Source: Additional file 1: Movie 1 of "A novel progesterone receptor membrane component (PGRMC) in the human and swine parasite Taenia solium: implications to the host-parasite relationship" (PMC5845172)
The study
The authors dissect T. solium cysticerci (the larval cyst stage) from skeletal muscle of naturally infected pigs, culture them in serum-free medium with or without the host steroid hormone progesterone, inspect scolex evagination and worm length daily, and ask whether a parasite protein could bind the hormone.

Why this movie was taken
It accompanies the culture experiment and puts a treated and a control parasite side by side. Left: cysticercus cultured with progesterone (the methods give 40 nM; a figure legend says 40 ng). Right: control cysticercus (the methods list medium alone or 0.3% ethanol vehicle as controls; which one is shown is not stated). Cultures were kept for 5 days at 37 °C in 5% CO2; the exact time of filming is not stated. Live parasites were filmed with an Olympus MO21 microscope; no fluorescent marker or stain is mentioned. There is one field of view, with no labels, clock or scale bar; frame interval and playback speed are not given.

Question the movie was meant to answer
Do the progesterone-treated and control cysticerci differ in form, size, appearance or movement, and if so, how?

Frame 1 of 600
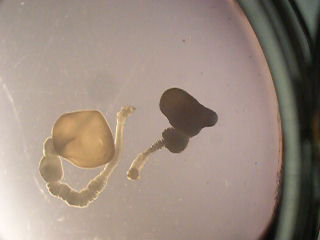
Each animal is a Taenia solium cysticercus, a larva made of a fluid-filled bladder, a neck and a scolex, the head that carries suckers and a hooked rostellum. In pig muscle the scolex stays tucked inside the bladder. In the human gut, warmth, bile and digestive enzymes normally make it evert, body-wall muscle drives the movement, and stem cells in the neck then build the adult chain of segments. The experiment asks whether host progesterone promotes this step toward the adult.

Both larvae have already everted, so evagination alone does not separate them. The progesterone-treated worm has a long body that leaves its bladder through two rounded, pinched lobes, runs through a coarsely ridged hind body, and crosses back over the bladder as a slender neck ending in the small scolex. The control has put out a much shorter body, tightly ringed near the bladder. Ridges and rings could be contraction folds of the tegument or, in the treated worm, the first proglottid boundaries; one frame cannot tell, and some of the length difference could be muscle tone instead of growth.

The treated bladder is rounded and translucent, consistent with a thin wall stretched over clear fluid. The control bladder is lobed and opaque. In other T. solium cultures, loss of vesicle translucence marks injured cysts (PMC3591161), so declining health is possible, as are a contracted or thickened wall or dense contents. One frame cannot show motility or viability, and this is one worm per condition.

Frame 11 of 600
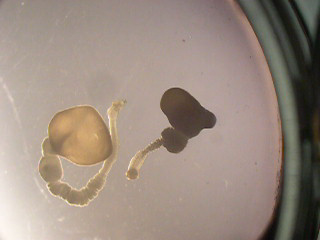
Both larvae are being rocked by their medium, with a small lean of the treated neck added on top. The two bladders swing back and forth together about every six frames while the well rim and the specks on the dish stay still, and two separate worms would not coordinate such a rhythm. The treated bladder's far side domes and flattens in step with the swing, as expected of a thin, fluid-filled sac deformed passively.

The treated scolex swings much farther than its bladder in each cycle, probably because the free neck is easily dragged. It does not fully return, and so ends up leaning toward its own bladder. Longitudinal muscle on that flank may have shortened, but the medium could also have pushed the light neck over. The back part of the body barely moves, probably because it rests on the dish.

The control turns slightly as a whole in the same rocking, and its neck keeps its length and its rings. Nothing here separates muscle action from passive motion well enough to compare motility, and the movement is far too fast to be growth.

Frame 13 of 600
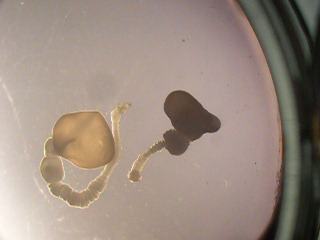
Both larvae are carried together by moving medium in one further swing of the rocking. The two bladders and both scoleces shift the same way by similar amounts while the well rim and settled specks stay put. The treated bladder and scolex travel farther than the hind body, as expected if that part rests on or drags against the dish. The control's bladder also turns by about 3 degrees as it moves, so even the rotation can be passive.

The treated bladder flattens along its far side and becomes more angular. It had this same outline at the same phase of earlier swings, so the change is best read as passive deformation of a thin sac, and contraction of its wall muscle is not needed to explain it. The control's end lobe and scolex rim look slightly different, but turning of the body could produce both.

Neither body clearly lengthens. This interval reports the fluid around the worms more than the worms themselves, and it shows no treatment difference in motility or growth.

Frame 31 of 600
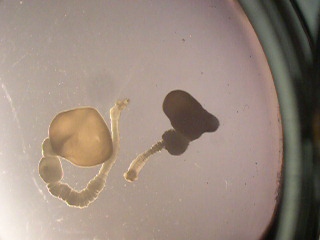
The rocking dies away, and a small swing of the control's forebody becomes visible beneath it. Its scolex moves toward the treated worm, clearly farther than its bladder shifts, while the bladder hardly turns, so drift alone does not explain this. The neck's length along its curve and its reach from the basal lobe stay the same. The larva is therefore pivoting and slightly straightening its neck rather than extending it, probably through longitudinal muscle on one flank.

Both larvae are still carried to and fro together at first, in swings of about five frames that shrink until the bladders are nearly still. Such damped motion fits medium settling after the dish was disturbed. The treated bladder alternates between flat and domed with these swings and ends domed, again as a passive sac would.

The treated neck keeps its lean toward its own bladder and shows little further bending. Here the control is slightly the more active larva, but the movement is a change of posture and neither worm grows.

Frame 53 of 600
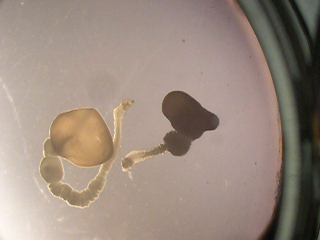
The control larva swings its forebody sideways toward the treated worm, mostly in the later part of the interval, while its bladder stays in place but turns about 5 degrees the opposite way. That counter-turn is what recoil in a loosely resting body would give, and it supports a swing driven by the worm's own muscle. The neck bends just behind the scolex, which now points across the neck's axis. Longitudinal muscle has probably shortened on one flank against the resistance of the fluid-filled tissue. The neck gains no length, so this is searching-type bending rather than extension.

A pale wisp becomes exposed as the control head swings off it. The wisp stays where it is on the dish and is not dragged along, so it is debris or a scratch and not part of the scolex.

The treated scolex becomes more compact and moves steadily away from its bladder, farther than the bladder itself shifts. This suggests mild active flexing in both larvae, with the larger movement in the control, and no visible growth in either.

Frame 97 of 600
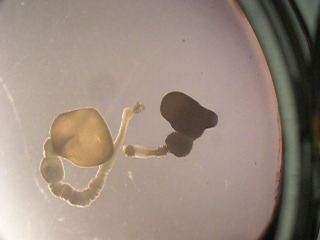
Both larvae are now bending their forebodies with their own muscle. The treated worm's neck leans steadily away from its bladder, carrying the scolex toward the control and opening a gap, while the bladder and hind body hardly move. Drift cannot explain this, so the treated worm now shows clear independent movement too. Its scolex outline becomes more lobed, probably because the suckers flex or the head turns.

The control carries on swinging toward the treated worm's neck. The scolex, which had pointed across the neck, comes back into line with it, but the whole neck keeps turning the same way until it lies level with the place where the treated neck crosses its bladder. Most of this happens in the first half, then the pose is nearly held. The bend has therefore moved from just behind the head to the neck base. Its bladder pivots about 6 degrees the opposite way, again as recoil from muscular bending.

The control's neck also becomes roughly a tenth shorter and a little broader, so some longitudinal muscle is tightening on both flanks. Neither worm lengthens, and their activity now looks comparable.

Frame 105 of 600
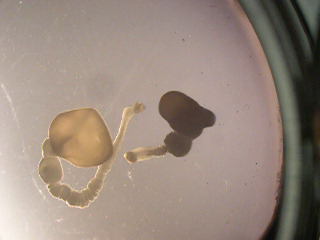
The control larva reverses its swing and begins to draw its neck in. Its scolex moves sideways away from the treated worm, slowly at first and faster toward the end. The neck pivots near its ringed base, turning from nearly level with the treated worm's neck crossing to an oblique line. It also becomes nearly a tenth shorter and slightly thicker, mostly in the second half. Longitudinal muscle has therefore probably shortened more on one flank, which swings the head, and to a lesser degree all round, which shortens the neck.

The treated worm holds its neck posture, with its scolex almost stationary. Its bladder and hind body slip slightly away from the control, and the control's bladder shifts the same way. This shared small displacement fits passive drift better than two coordinated contractions.

The control is briefly the more active worm, but neither visibly grows.

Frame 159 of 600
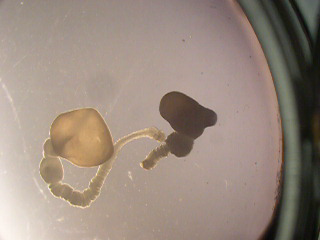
The control larva first pulls its forebody in, and then the treated worm makes its largest movement so far. The control's neck finishes its swing and loses over a quarter of its length, most of it within about the first dozen frames and the rest slowly. It becomes thicker and darker as coarse rings spread from its base along most of its length. Longitudinal muscle has probably contracted on both flanks, buckling the tegument into folds. Rings appearing this fast strongly support contraction folds rather than proglottids, and show that part of the control's shortness is muscle tone.

The treated worm holds its posture for about two thirds of the interval, then quickly sweeps its scolex toward the control, arching its neck until the head lies at or very near the control's neck base. Its bladder and hind body hardly move, so this is active one-sided bending, with little clear length change. The control had already contracted, so touch did not trigger its shortening. The approach could be chance searching; attachment by suckers is not evident.

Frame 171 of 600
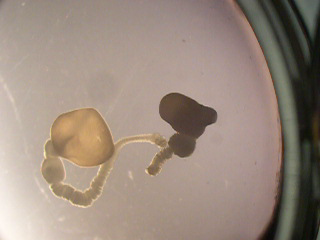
The treated worm keeps its head against the control's neck base and is probably pushing the whole control worm around. Its arched neck flattens, carrying the scolex along the control's flank toward the control's head, while its bladder and hind body shift only slightly toward the control. Longitudinal muscle on the bent side has probably eased, or the opposite side has tightened.

Over the same interval, the control's ringed neck and the rounded lobe at its base swing away from the treated worm, and its main bladder turns with them by about 5 degrees. The bladder had been still until the treated head arrived, and it turns in the same direction as the neck. When the control bent by its own muscle earlier, its bladder recoiled the opposite way. A push at the neck base therefore explains this rotation better than the control's own bending, although the neck turns a few degrees more than the bladder, so some of its own muscle action may be added.

Contact is now more likely than mere overlap, but sucker attachment is not resolved. The coarse rings persist and the neck keeps its length, so the control remains contracted.

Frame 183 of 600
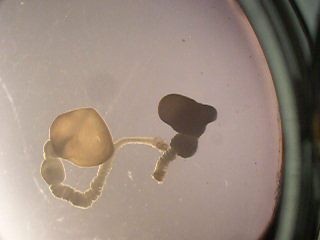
The control larva keeps swinging its forebody away from the treated worm, now through a mixture of being turned and bending itself. Its main bladder and basal lobe rotate about another 5 degrees in the same direction as the neck, slowing toward the end. This fits a continued push from the treated head, which still lies against the neck base. The neck turns further than the bladder, by more than 10 degrees, and its front half turns more sharply than its base. A push near the base would not bend it beyond the contact point, so longitudinal muscle is probably shortening on the far flank as well. Neck length hardly changes and the rings persist, so the control remains largely contracted.

The treated worm straightens its neck a little more and keeps its scolex against the control's neck base. Rounded outlines on that scolex are probably suckers, but no pulling or stretching of the control's surface shows that they have gripped. The rotation needs only contact, not grip.

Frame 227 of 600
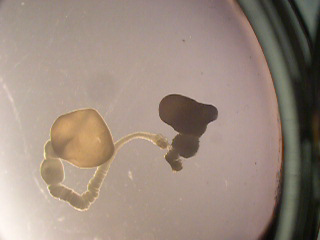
The control larva contracts and curls its forebody. Its neck first continues swinging away from the treated worm, then kinks near the middle, bringing the scolex around beneath its own basal lobe. Most of this happens in the first two thirds of the interval, after which the pose is nearly held. The neck also becomes stubbier and darker, losing roughly a quarter or more of its visible length, although tilt could exaggerate this. Longitudinal muscle has probably shortened all round but more strongly on the inner flank. The bladder stops rotating early on while the neck goes on curling, so this movement is the control's own muscle and not pushing.

The treated worm arches its neck again while its scolex stays almost in place, so bending and perhaps slight elongation are shared along the neck. A small gap opens between its head and the control's neck base, and late in the interval a short pale bridge spans it. This could be the tip of the treated rostellum or a strand of mucus or tegument; it is too small to identify. The control's neck is not visibly dragged, so firm sucker attachment remains unsupported. Withdrawal from touch is possible, but the control shortened earlier without contact, so spontaneous contraction remains equally plausible.

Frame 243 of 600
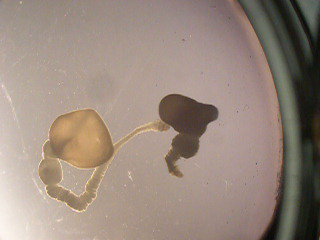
The treated worm unbends its neck and swings its scolex off the control's neck base, across the gap to the edge of the control's main bladder. The head barely moves at first, makes most of the swing after the middle of the interval, then edges up to the bladder. The muscle that held the arch has probably relaxed while the opposite flank shortened. The pale bridge to the control's neck base is lost as the head leaves. The control's neck is not visibly pulled, and its bladder neither turns back nor shifts, so whatever contact there was carried little force. Late on, the treated bladder and hind body slip slightly backward while the control's bladder stays put, perhaps recoil from the moving head.

The control partly reverses its contraction: its neck becomes slimmer and longer, and the scolex moves away from the basal lobe, opening the hooked bend. Longitudinal muscle is probably relaxing as circular muscle squeezes the tissue, though sharper focus exaggerates the finer outline. This recovery is again a change in muscle tone, not growth. Both worms are active, so motility alone does not separate them here.

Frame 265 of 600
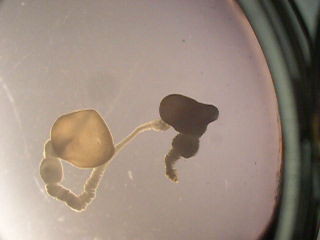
The control larva keeps relaxing out of its hooked posture. Its scolex swings steadily away from the basal lobe, opening the kink into a gentler curve, while the lobe and main bladder hardly move. Longitudinal muscle on the inner flank is probably easing, perhaps with help from the opposite flank or circular muscle. The neck gains little clear length and its rings persist, so it is mainly straightening and remains partly contracted.

The treated worm holds its neck extended, with its head against the edge of the control's bladder. That bladder's outline is neither dented nor drawn out, so the contact shows no forceful pushing or sucker grip. The treated bladder and adjoining hind body slip slightly toward the control, while the scolex and the far bend of the hind body stay nearly fixed. This roughly reverses the earlier backward slip and fits passive rocking or a small postural adjustment. The control is the more active worm here, but neither visibly grows.

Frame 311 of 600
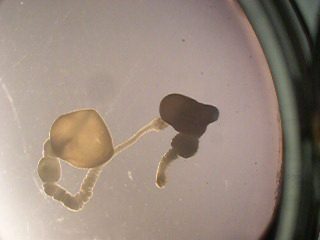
The control larva finishes unbending and lengthens its neck: its scolex swings steadily toward the treated worm's side, and the hooked neck opens into one gentle, smoother curve. Its bladder stays in place and the basal lobe turns only slightly, so longitudinal muscle on the formerly shortened flank is probably relaxing. The neck also lengthens along its curve by roughly a fifth or more and becomes paler, so muscle is easing all round, perhaps with circular muscle squeezing. The coarse rings become shallower along much of the neck, again as expected of contraction folds and not proglottids. This gain only restores length lost in the earlier contraction, so it is not growth.

The treated worm flattens the arch in its neck early, then develops a shallow S-bend, probably as different stretches of longitudinal muscle shorten on opposite flanks. Its scolex stays beside the control's bladder while its hind body slips slightly away. The straightening neck may push it back, though passive rocking is possible. The control's bladder is not visibly pulled, so sucker grip remains unsupported.

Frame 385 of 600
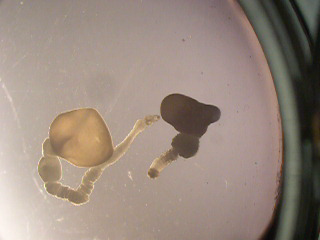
The treated worm draws back its forebody and starts a slow wave of contraction along it. Early in the interval its head leaves the edge of the control's bladder, and the broad end becomes a narrow, pointed cone with round suckers appearing behind it. This is probably the rostellum pushing forward, although a head seen edge-on could look similar. A swelling then forms in the neck just in front of its own bladder. It broadens and moves tailward onto the crossing while the neck shortens, as expected if longitudinal muscle contracts there and tissue is displaced backward in a peristaltic wave. The hind-body bend becomes squarer. The head withdraws without drawing out the control's bladder, again arguing against sucker grip.

The control first lengthens its neck a little further, then shortens it slightly below its starting length as it swings its scolex toward the treated worm's side, fastest around mid-interval, until the neck is nearly straight. Its scolex becomes a compact dark cap beyond a paler neck, perhaps through contraction or rotation of the suckers. Rings persist near the neck base. Both worms reshape themselves actively, and neither visibly grows.

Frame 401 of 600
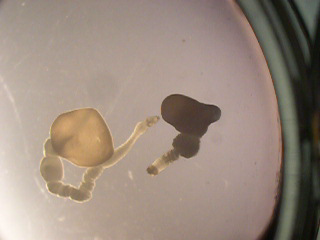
The treated worm mostly holds its posture while the swelling in its forebody creeps slightly farther tailward across its bladder and its hind body is gently drawn in. The lower bend moves toward its own bladder throughout, and the whole hind body edges toward the control late on, yet the scolex stays almost in place with its narrow tip close to the control's bladder. Longitudinal muscle along the hind body and the neck crossing has probably shortened slightly, a small continuation of the earlier contraction. Both bladders also shift very slightly the same way, so drift contributes. The hind body's bend looks smoother, but softer focus could hide its finer folds.

The control's neck pivots a little farther toward the treated worm without clear length change, again fitting one-sided muscle shortening. Dark folds remain gathered near its base while the stretch behind the scolex stays pale and smoother, suggesting that contraction is uneven along the neck. Both larvae are in a quieter phase, with no visible growth or clear difference in activity.

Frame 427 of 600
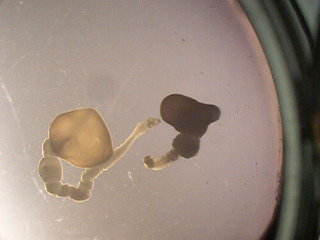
The control larva curls the front of its neck into a hook, with the scolex turning toward the treated worm's outstretched neck. The swing builds steadily, while the ringed neck base, basal lobe and bladder stay nearly still. Longitudinal muscle just behind the scolex has probably shortened on the inner flank. This differs from the previous interval, when the neck pivoted as a fairly straight rod, and shows that the larva can bend separate stretches of its neck. The basal rings persist, so that part remains contracted.

The treated worm slims and straightens the front of its neck as the swelling moves tailward past the bladder crossing toward the hind body. The front probably relaxes its longitudinal muscle while the contraction passes back, which continues the slow peristaltic wave. Its scolex hardly moves, while its bladder and hind body slip slightly backward; the control's bladder shifts a little the same way, so drift contributes. Two rounded suckers are now clear, with only a short knob in front, so the rostellum has probably been partly withdrawn, though a turning head and sharper focus could contribute. Neither worm visibly grows.

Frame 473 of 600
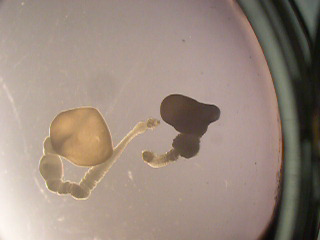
The treated worm passes its swelling into the hind body. The neck ahead of the bladder becomes thinner and straighter, while the stretch between bladder and hind-body bend loses its angular step and becomes a straight, broader, finely ringed taper. The change builds gradually while the scolex barely moves. Circular muscle is probably squeezing the front as longitudinal muscle keeps the rear short, shifting tissue backward. This is the next position of the swelling that formed in the neck and crossed the bladder, so a slow tailward peristaltic wave is now the likeliest reading. The lower bend and the bladder also move slightly as the body straightens. The coarse steps of the hind body giving way to fine rings shows that at least those steps were muscle folds.

The control's scolex swings a little farther toward the treated neck, mainly later on, while its neck base and bladder stay still. Longitudinal muscle on the inner flank has probably shortened slightly more. Its rings look finer and more regular as the neck lengthens by about a tenth, though sharper focus may contribute. Neither larva visibly grows.

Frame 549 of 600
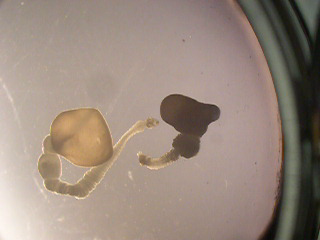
The treated worm carries its contraction farther tailward, which strengthens the peristalsis reading. The broad, finely ringed stretch behind the bladder crossing now extends around the lower bend. There, a narrow, beaded part of the hind body gradually fills out into an even tube, while the lobe behind it becomes rounder and more sharply pinched off. Circular muscle in the narrow part has probably relaxed as tissue and fluid are pushed back from the neck, which slims and arches slightly. The scolex stays almost in place, so the worm redistributes its volume without travelling or clearly lengthening.

The control pushes its scolex slightly farther from the neck base and reshapes it. A small pale knob appears at its tip before mid-interval, and the rounded dark cap then becomes a flared, angular end. This is probably the rostellum or a sucker moving, although head rotation could look similar. The neck's small extension probably reflects relaxing longitudinal muscle. Both larvae remain active, with no visible growth.

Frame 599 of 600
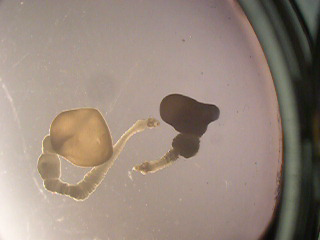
The control larva unbends its hooked forebody and pushes out the front of its scolex. The head swings away from the treated worm's neck, slowly at first and faster late on, until the neck is almost straight, while its bladder and basal lobe stay nearly still. The neck's length along its curve hardly changes, so longitudinal muscle on the inner flank has probably relaxed. The flared end narrows to a pale, pointed tip late in the interval, probably the rostellum protruding, though a turned head could look similar.

The treated worm mostly holds its posture. Its lower bend bulges slightly outward and stays finely ringed, so the contraction there persists, but does not clearly travel farther.

Across the movie both larvae are alive, everted and moving. The treated worm keeps a longer, slimmer body and clearer bladder, but this pair cannot show whether progesterone caused that difference, and no growth was visible.

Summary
Each Taenia solium cysticercus carries its scolex on a neck attached to a fluid-filled bladder. Body-wall muscle works against this fluid-filled tissue: one-sided longitudinal contraction probably bends the neck, all-round contraction shortens and folds it, and circular muscle slims it. Both larvae are already everted at frame 1, and until about frame 24 they rock together every five or six frames, as moving medium would drive. The control's neck swings toward the treated worm until frame 97, then reverses and loses about a third of its length by frame 159, throwing coarse rings. It hooks beneath its basal lobe by frame 227, then relaxes and lengthens by frame 311. It hooks again at frames 427–473 and straightens by frame 599. The treated worm leans away from its bladder by frame 97 and sweeps its head to the control's neck base by frame 159; the control, bladder included, then turns about 12 degrees by frame 192, probably pushed. The head moves to the control's bladder by frame 243 and draws back from about frame 330. A swelling then travels tailward from its neck into its hind body through frame 549. The control's coarse rings come and go, so they are contraction folds rather than proglottids. Neither worm visibly grows.

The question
Partly. The two larvae differ in form and appearance throughout. The progesterone-treated worm has a much longer evaginated body and a rounded, translucent bladder; the control has a short forebody and a lobed, opaque bladder (frames 1, 97, 385, 599). Muscle tone changes the control's length (frames 97–325), but even relaxed it stays far shorter. Evagination does not separate the pair, and bladder size does not differ as clearly as body length. The treated hind body is cross-ridged, but its coarse steps also smooth out (frames 427–549), so young proglottids are neither shown nor excluded. Both move actively and alternate in activity (frames 53, 159, 227, 473), so motility shows no consistent difference. With one worm each and no starting state, the movie cannot attribute any difference to progesterone or show growth.

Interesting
1. The control's bladder stays opaque while its neck moves vigorously (frames 97–599). In other T. solium cultures, loss of vesicle translucence marks injured cysts (PMC3591161), so this larva may be damaged yet motile; a contracted or thickened wall would look similar. The contrast is clear, its cause uncertain. Vital dye, histology and fluid analysis across many cysts, imaged under even light, would test this.

2. Different neck stretches act separately: the control hooks its front over a still base (frame 427), and the treated worm's swelling moves from in front of its bladder to the hind body (frames 334–549). The tailward movement is clear; peristalsis is its likeliest cause. Timed width maps along the body, with serotonin or muscle blockers, could test for repeated waves and neural control.

3. The control's bladder turns against the neck when the control bends itself (frames 31–97), but with the neck once the treated head reaches its neck base (frames 155–192). This suggests real pushing contact. The head later leaves without pulling the control, apart from a tiny pale bridge at frames 221–231 that could be rostellum or mucus. Suckers may need gut-surface cues to grip, but this is a guess. Side-view imaging on inert versus mucus-coated surfaces would test it.

